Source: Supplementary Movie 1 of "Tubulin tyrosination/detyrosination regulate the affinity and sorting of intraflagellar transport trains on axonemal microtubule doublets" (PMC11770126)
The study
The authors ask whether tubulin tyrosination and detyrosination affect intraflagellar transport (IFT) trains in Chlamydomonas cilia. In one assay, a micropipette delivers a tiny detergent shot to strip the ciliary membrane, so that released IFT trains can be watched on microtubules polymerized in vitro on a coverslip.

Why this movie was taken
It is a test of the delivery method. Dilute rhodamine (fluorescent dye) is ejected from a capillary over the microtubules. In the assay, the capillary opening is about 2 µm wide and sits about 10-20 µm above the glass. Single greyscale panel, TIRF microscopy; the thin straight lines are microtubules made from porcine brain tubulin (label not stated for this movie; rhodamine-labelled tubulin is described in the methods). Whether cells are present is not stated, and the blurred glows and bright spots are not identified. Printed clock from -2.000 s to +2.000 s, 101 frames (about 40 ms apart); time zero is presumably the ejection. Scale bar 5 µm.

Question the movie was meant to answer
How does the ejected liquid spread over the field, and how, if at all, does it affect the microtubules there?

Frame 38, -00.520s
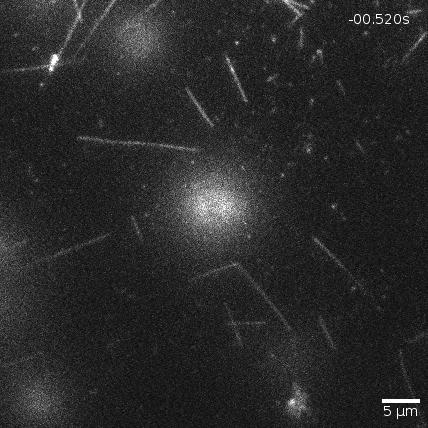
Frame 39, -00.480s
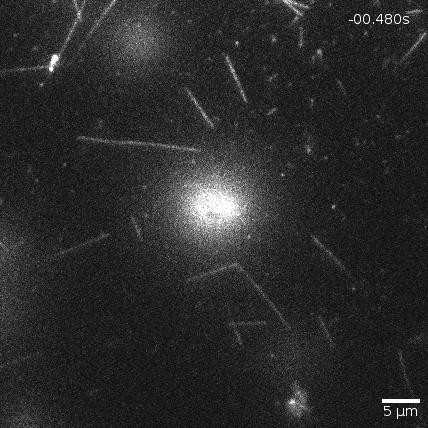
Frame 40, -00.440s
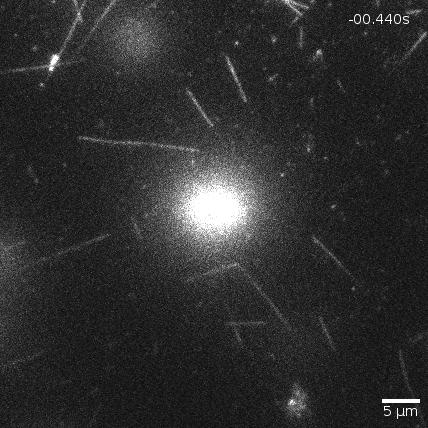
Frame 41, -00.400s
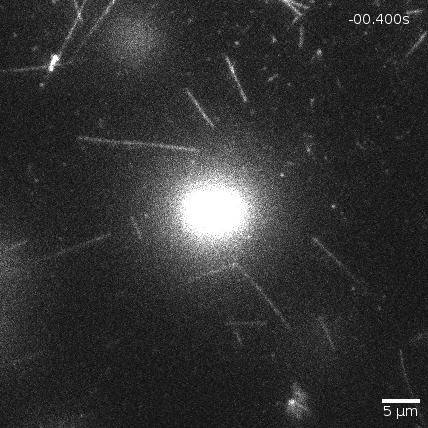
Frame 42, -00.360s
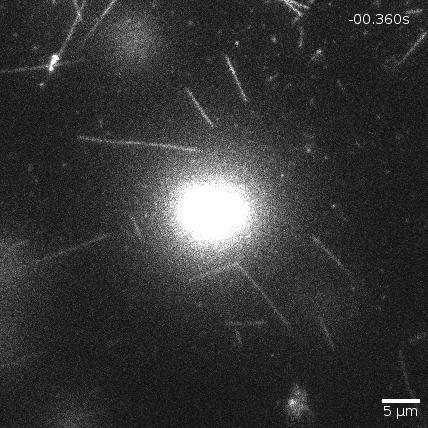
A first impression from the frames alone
Two bursts of loose polymer entering the TIRF layer bracket the dye pulse, while bound tracks stay still. Seen: short fragments and loose ends enter together at about -0.72 s, before the central glow brightens, and again at about +0.68 s, when no new dye appears. Bound filaments keep their sharpness and position both times. Inference: two mechanical events, such as pressure on and off or capillary movement, stir the solution without dragging tethered polymers. This matters for the assay, because a released IFT train could be carried onto or off a track at moments separate from the chemical exposure. A detergent test scored only by the dye would miss these flow windows.

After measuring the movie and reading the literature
Late flow jolt brings loose microtubules to glass
In one recorded dye shot, a sudden movement of the liquid about one second after the dye peaked brought loose microtubules to the glass, while the matching burst claimed before the dye is weak and its cause, like that of the later one, is untested.

The tests that would settle the cause could not be run: there is one dye shot, no pump log and no control without pressure. Of the two bursts the first reader described, one of two is clear, in 1 of 1 shots.

The movie asks whether a small shot of dye from a capillary disturbs microtubules on glass. In frames 68-72, about a second after the dye peak, the area of newly visible thin objects rises to 350-581 px, against 176±43 px before the shot. Far from the dye, the four highest frames of the movie are 69-72, and 10 of 37 lasting gains begin at frame 67 or 68. The out-of-focus glows make their largest jump at frame 68, one moving about 10 µm in 40 ms and then slowing. Leftover dye clears faster, with no new dye. Together these are best explained by a sudden movement of the liquid.

Some measurements go against a clean story. Loose area stays raised and rises again at frames 97-98 while the glows are quiet. Five of seven filament segments are 1-10% brighter in frames 68-72, so a small focus change may contribute. The bent filament shifts slightly. Whole-field registration is otherwise steady at 0.05 px.

The earlier burst is weak. Whole-field counts and glow motion at frames 33-36 lie inside baseline. Yet the upper right peaks at frame 34, one glow shifts, and 7 of 37 lasting gains begin there. Dye follows within 1-2 frames, so the jet's front arriving first is a fair reading, but untested.

Nor is the pulse quiet: one filament of 4-5 µm lands in a single frame at frame 44 and stays.

The paper says ejection does not displace neighbouring microtubules. Fig. S6 plots only dye, its montage ends at 0.375 s, and the late event seems to fall in its Pump OFF period. The text read does not mention it. None of three other movies could test it, and Movie 5 gives no clear counterpart.

Pump or capillary, a knock and a passing cell all remain possible causes. Flow near pressure pipettes is an ordinary hazard. The modest point is that landings in this assay could follow flow as well as binding, so shots should be repeated with the pump logged and the liquid watched for a second afterwards.

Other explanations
1. Two mechanical events, pressure on and off, bracketing the pulse: about 15%. For: changes at frames 33-36. Against: whole-field counts are in baseline there; the dye's saturated area already shrinks from frame 44, about 1 s before frame 68; and the late event appears to lie in the interval marked Pump OFF (my alignment of that plot with the movie).

2. A passing or swimming cell, or an outside knock, as the cause at frame 68: about 35% together. For: cells in Movie 3 look like such glows; glows here are 5.5-6.3 µm wide at half height. Against a single cell: several glows change together, and about 245 µm/s is faster than usual Chlamydomonas swimming (established knowledge). A glow passing at frames 91-93 has no comparable fragment step.

3. Small focus or illumination change: about 8%. For: the 1-10% brightening of five of seven segments. Against: it is far smaller than the two- to threefold rise in loose objects, two segments dim, and glows move sideways.

4. Fragments hidden by dye before frame 68: under 5%. It can explain low counts at frames 40-48, but not counts above the pre-shot maximum far from the dye.

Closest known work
Nearest opened: PMC11770126 (the source; passages read). Same movie: no displacement and exponential dye fall. Left as new: loose filaments entering at frame 68 with a liquid jolt, and a filament landing during the pulse, each in 1 shot.

PMC12610376 (opened, passages only): control of micropipette outlet flow, which says manual pressure injection is imprecise. Differs: in vivo, no TIRF microtubules, no late flow event in the passages read.

PMC4379470 (not opened, abstract only): microtubule bundles patterned by hydrodynamic flow. Differs: self-assembly, not a local shot.

Searches on flow landing, puffer artefacts and backflow found no direct match; that is a limited search.

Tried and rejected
A first whole-field count at a higher threshold showed no rise at frame 33; regional counts were made to rule out dye noise. The area bump at frame 38 lies mainly in the brightening dye spot and is treated as noise, although the far region also reads 262 there, below its baseline max of 278. New filaments are not aligned with the source (8, 14, 17, 47, 56, 81 degrees), so radial alignment is not claimed. Cell tracking in Movie 3 and loose-filament area in Movie 5 did not support repetition. My earlier statement that bound filaments did not change at all is withdrawn: the bent one shifts slightly and five of seven segments brighten by 1-10%.

